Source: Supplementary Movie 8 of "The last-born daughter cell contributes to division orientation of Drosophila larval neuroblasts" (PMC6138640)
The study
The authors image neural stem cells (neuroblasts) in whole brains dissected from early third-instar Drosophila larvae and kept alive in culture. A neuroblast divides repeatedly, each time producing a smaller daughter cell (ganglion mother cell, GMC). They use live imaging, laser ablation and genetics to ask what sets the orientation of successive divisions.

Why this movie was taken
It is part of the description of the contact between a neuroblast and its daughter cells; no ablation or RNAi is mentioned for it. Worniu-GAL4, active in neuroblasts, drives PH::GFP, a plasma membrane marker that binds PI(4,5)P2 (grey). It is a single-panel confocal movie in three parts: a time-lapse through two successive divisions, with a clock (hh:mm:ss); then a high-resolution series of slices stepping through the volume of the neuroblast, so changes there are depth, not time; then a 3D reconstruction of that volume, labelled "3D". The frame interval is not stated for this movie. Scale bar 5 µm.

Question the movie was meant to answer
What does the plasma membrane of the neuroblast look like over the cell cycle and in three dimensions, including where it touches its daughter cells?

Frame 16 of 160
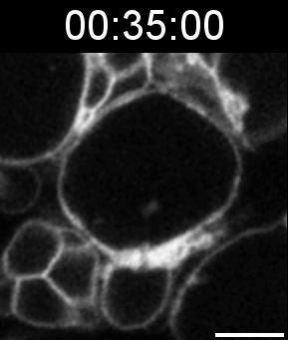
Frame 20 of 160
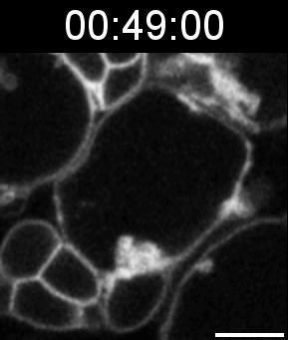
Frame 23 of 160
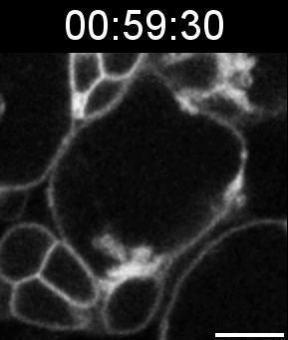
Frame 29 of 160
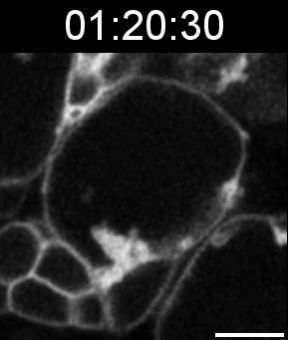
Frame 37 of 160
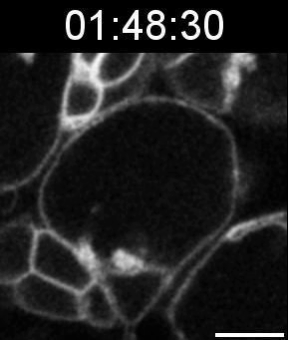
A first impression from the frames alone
A large, restless folded membrane mass marks the young mother-daughter contact through interphase and is erased within one interval at mitosis. Seen: after furrow closure the flat band becomes a mass about 3 µm across that changes shape between 3.5-minute frames for about 95 minutes, then is gone between 2:09:30 and 2:13 as the cell becomes a sphere. It returns at the second closure. Borders between older cells stay thin and smooth. Inference: this is a regulated interdigitation or membrane reserve, not just leftover furrow membrane. It could store surface for rounding, or mark the last division site until the next spindle forms. One cell is followed over two divisions, so the cyclic pattern rests on few events.

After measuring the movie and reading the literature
Mother-daughter membrane folds vanish at each cell division
After each division, the fly neural stem cell has a tangle of membrane beside its newest daughter, keeps it until the next division, loses it as the cell rounds up, and then regains it; the paper that published the movie already describes this.

A Drosophila neuroblast divides repeatedly, each time leaving a small daughter at its basal side. Here a bright tangle of membrane lies in the neuroblast where it touches that newest daughter. The observation holds, and it is already published.

What could not be shown comes first. No test here perturbs the folds, so cause and function are open. Single-plane imaging cannot exclude out-of-plane folds in this cell's mitoses. 'Restless' failed its measurement: overlap between frames was 0.66 for the mass and for quiet older borders, though the shape change is visible by eye.

What was seen: thick membrane covered 8.5-12.9 µm2 from 0:38:30 to 1:45, 6-10 µm2 until 2:09:30, 1.7 µm2 at 2:13, and 10.4 µm2 after the next closure. It was lost in 2 of 2 mitoses of this cell. Reference structures did not dim as it vanished. With Movies 1 and 5, the count is 6 of 6 mitoses in 3 cells, scored by eye outside this movie. Cindr behaved similarly in Movie 9. Movies 4 and 10 could not be scored. In 4 of 6 mitoses the mass first flattened into a sheet, so erasure is staged, not a single jump. A second patch at other depths shows the folds are not strictly confined to one contact.

The best explanation is a regulated set of actin-associated tubules at the new interface. A store for rounding fits poorly: the outline shortens from about 44-45 to 40 µm in this plane. The cortex brightened clearly in 4 of 5 sectors in the second mitosis but only 2 of 5 in the first, which does not show that fold membrane spreads over the cell; apical flow of such membrane is known.

The source paper cites this movie for tubules formed within 5 minutes of furrow closure, kept through interphase and lost at prophase (Fig. 4b). Its Fig. 2d shows the mass remaining in a neuroblast whose daughter was ablated, which argues that it is largely the neuroblast's own and that tubules alone do not fix the axis. Fig. 5 links interface proteins to division orientation, with the mechanism marked as unknown; I saw no evidence there that the tubules themselves were lost.

The nearest other papers opened, PMC8174105 and PMC10331462, describe neuroblast extensions, protrusions at the furrow after cytokinesis and apical membrane flow. What is left as new is small: the area curve and the flattening stage.

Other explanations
1. Membrane store for rounding (about 5%). Against: the fold-free outline shortens (hull perimeter about 44-45 µm in frames 19-33, about 40 in 45-47; one plane, one cell). Storage for later cleavage is untested.
2. Leftover furrow membrane as the origin (about 20%; compatible with regulation). For: the mass appears at the furrow. Against it as the full story: about 95 min of persistence and loss timed to mitosis. Origin untested.
3. Endocytic or midbody-derived compartment (about 5%). Against: joined to the interface; extensions remain after midbody internalisation (Supplementary Fig. 3).
4. Focus or plane artefact (below 2%). Against: z-series, Movie 1 3D view, unchanged reference structures.
5. GMC contributes part of the folds (about 15%). For: worniu-GAL4 signal labels both cells, and PMC8174105 reports progeny filopodia. Against a mainly GMC origin: the bright mass remains inside the neuroblast at 0h49 and 0h59 after the GMC was ablated (Fig. 2d, one example cell shown).

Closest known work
PMC6138640 (opened, the source): nearest. Same structure, place, timing and proposed role. Left over: area over time and the flattening stage.
PMC8174105 (opened, passages): neuroblast extensions, progeny filopodia and actin-dependent, apically directed membrane movement in prophase; not about erasure of this mass.
PMC10331462 (opened, passages): PH::GFP and actin mark a population of protrusions at the furrow after cytokinesis, plus apical SCAR/Arp2/3 protrusions in metaphase; reports apical flow of PIP2-rich membrane and argues against protrusions as an important reservoir. This also accounts for the apical brightening I measured.
LaFoya and Prehoda 2023 (Dev Cell, membrane reservoir): seen only as a reference, not found openly, not read.

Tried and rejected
Restlessness by frame overlap: no difference from the quiet lattice (0.66 and 0.66). Cortex brightening, first taken from one sector, was re-measured in five. Second mitosis, frames 36-40 to 44-47: upper right 73 to 121, top 77 to 137, upper left 101 to 146, left 65 to 106, but right 76 to 82 (4 of 5 clearly up). First mitosis, frames 9-10 to 13-14: top 76 to 129 and left 60 to 103 up, upper left 130 to 144 slightly up, upper right 101 to 97 and right 107 to 78 not up (2 of 5 clearly up). So not a uniform spread; neighbours touch these sectors. The a check outline leaked in frames 1-8 and 26, and those values are ignored. Saturation, repeated frames and bleaching rejected.

